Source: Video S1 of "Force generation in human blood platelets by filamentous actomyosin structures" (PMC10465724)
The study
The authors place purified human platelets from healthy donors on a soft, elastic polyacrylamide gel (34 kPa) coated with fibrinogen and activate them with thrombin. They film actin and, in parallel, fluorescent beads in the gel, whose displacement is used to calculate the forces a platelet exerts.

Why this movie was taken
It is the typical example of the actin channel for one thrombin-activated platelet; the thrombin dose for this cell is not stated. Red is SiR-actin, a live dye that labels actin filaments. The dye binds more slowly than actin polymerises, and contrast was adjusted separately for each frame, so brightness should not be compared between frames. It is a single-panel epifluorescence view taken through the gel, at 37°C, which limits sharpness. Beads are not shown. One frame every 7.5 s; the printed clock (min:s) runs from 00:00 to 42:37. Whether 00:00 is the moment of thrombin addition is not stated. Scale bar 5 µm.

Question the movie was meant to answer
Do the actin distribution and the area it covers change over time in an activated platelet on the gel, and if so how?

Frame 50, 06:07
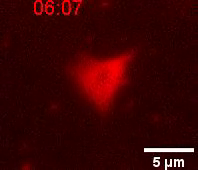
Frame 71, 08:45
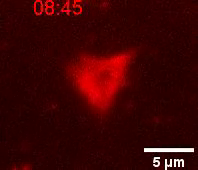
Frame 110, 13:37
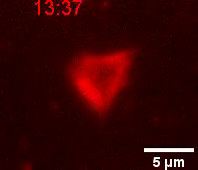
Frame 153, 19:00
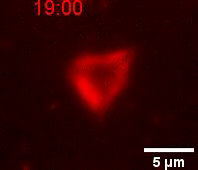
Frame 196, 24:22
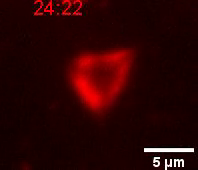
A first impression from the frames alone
Area growth nearly ends before the frame condenses, and force reportedly keeps rising in between. Seen: most area gain is complete by about 08:45, while the bar, side bands and hollow core develop mainly from then to about 20–22 min. Companion traction movie (not visible here): pull rises until about 20 min, then is sustained. Inference: force in this cell follows the internal bundling of actin more closely than spread area, so area would be a poor stand-in for contractile state. The late area kinetics depend on where the blurred edge is drawn, and this is one cell.

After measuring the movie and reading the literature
Platelet pull mostly precedes its visible frame
In this one platelet the actin patch slows its growth before a bright triangular frame becomes visible, but most of the final pull is already there by then, so the film does not show that force follows the frame more closely than the area.

What is missing comes first: this is one cell (1 of 1), both companion movies show the same cell, there is no myosin inhibitor, and bundles are not resolved. Order in time can be measured; cause cannot.

A thrombin-activated platelet turns from a blob into a triangle. The first reader saw spreading nearly finish by 08:45, a bright frame develop afterwards, and proposed that force follows the frame more closely than area.

The visible sequence partly holds. By 08:45 area has made 83-92% of its net gain for 4 of 7 edge definitions, but 61-75% for the other three, including the authors' own outline, which creeps outward to dimmer signal later. The bar first outshines the core at about 08:20. Three of 5 frame measures are at 15-44% of final change at 08:45 and about 90-96% at 20 min; two fixed-region measures, which also record spreading, are already at 74% and 89%. Saturation and focus do not explain the change.

The inference is not supported. Three of 3 hotspots are present at 01:45, when actin is a nearly solid patch with three tips. Fig. 5B plots hotspot forces for this cell: by eye, 65% of the rise is made by 5 min and 79% by 08:45. Two readings of Video S2 colours give 74% and 62% at 08:45. Against Fig. 5B force, areas miss by RMS 0.07-0.16, and edge/core and hollowing by 0.23-0.28.

Some results go the other way. The fixed core-to-rim ratio fits Fig. 5B best of all, and signed bar contrast overlaps the areas. With the thresholded force proxy, hollowing fits better than three of the seven areas. Inside the finding's window frame measures correlate at 0.98-0.99, higher than most areas, though everything rises together. So the answer depends on the metric; I put 75% on force mainly preceding the visible frame in this cell. Early bundles may be hidden by the out-of-focus centre and slow dye binding.

The source paper covers most of this: similar time constants for area and force, hotspots settling before actin is rearranged, and a suggested later actomyosin gain. Bundles lining a central void were filmed before (PMC5882949). Blebbistatin halves platelet force at unchanged area (PMC10877441), so area was already known as a poor measure of contraction. Fibroblasts show the spread-then-pull order (PMC2581916); this platelet pulls while spreading.

Open: whether the late 21-38% of force needs bundling. That takes many cells and a photostable inhibitor added after spreading.

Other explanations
(1) First reader: force follows bundling more closely than area. For: items (a)-(c) above; hotspot 1 rises from about 31 to 39 nN between 08:45 and 15 min. Against: 62-79% of force is present when the three cell-relative frame measures stand at 15-44%; poorer full-course fit with the two less biased force proxies. About 15%; the answer depends on the metric.
(2) Bundles exist early but are hidden by the out-of-focus rounded centre and slow SiR-actin binding. For: authors state both limits; core starts about 4 times brighter than the rim band. Against: nothing decisive here. About 40%, compatible with the claim about the visible frame but fatal to any claim about true bundling.
(3) Area plateau set by the threshold. For: 0.61-0.92 at 08:45. Against: every fixed share of peak bends at 7-9 min. Partly true.
(4) Display contrast or focus. About 5%.

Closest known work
PMC10465724 (source, opened): same sequence of early hotspots, later actin rearrangement and further force; no time course of bundling.
PMC10877441 (opened): nearest independent result. Low blebbistatin halves platelet force and loosens bundles with spreading area unchanged, so area is already known to be a poor stand-in for contractile state. Endpoint at 60 min, no time course.
PMC5882949 (opened): live platelet spreading in which filaments move outward and bundle into strong bundles lining a central void in 3-5 min; the authors note agreement with the timescale of contraction. So the hollow frame is known; here it is slower (until about 20 min), on a gel with SiR-actin, and force is measured in the same cell.
PMC2581916 (opened): fibroblasts spread with low force (about 100 nN), then force rises five-fold at late spreading. This platelet differs: most force rises during spreading.
Left as new: only a same-cell, numerical comparison of frame visibility with force, n = 1.

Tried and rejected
Bead optical flow on mmc4: displacements of tens to hundreds of pixels around the masked clock, discarded. Thresholded colour sum: discounts weak early traction and makes force look later than Fig. 5B; kept as worst case, and it does favour the reader against low-threshold areas. Absolute area from Video S2: my fit gave 4.75 S2 pixels per S1 pixel, which disagrees with the scale bars (34 against 10 pixels per um), so only normalised outline area was used. Outline tracing broke near 19 min; interpolated. Clock offset: best outline match at 45 s lag but nearly flat; shifts of 0, 45, 75 and -45 s tested (the last lines of that output were cut off). Correlation inside 08:45-21:52: not a usable test. My first draft said the frame fitted worse in all comparisons; checks show that is false, and it is corrected. Fig. 5B was read by eye and is a sum of three local force magnitudes, not total force.

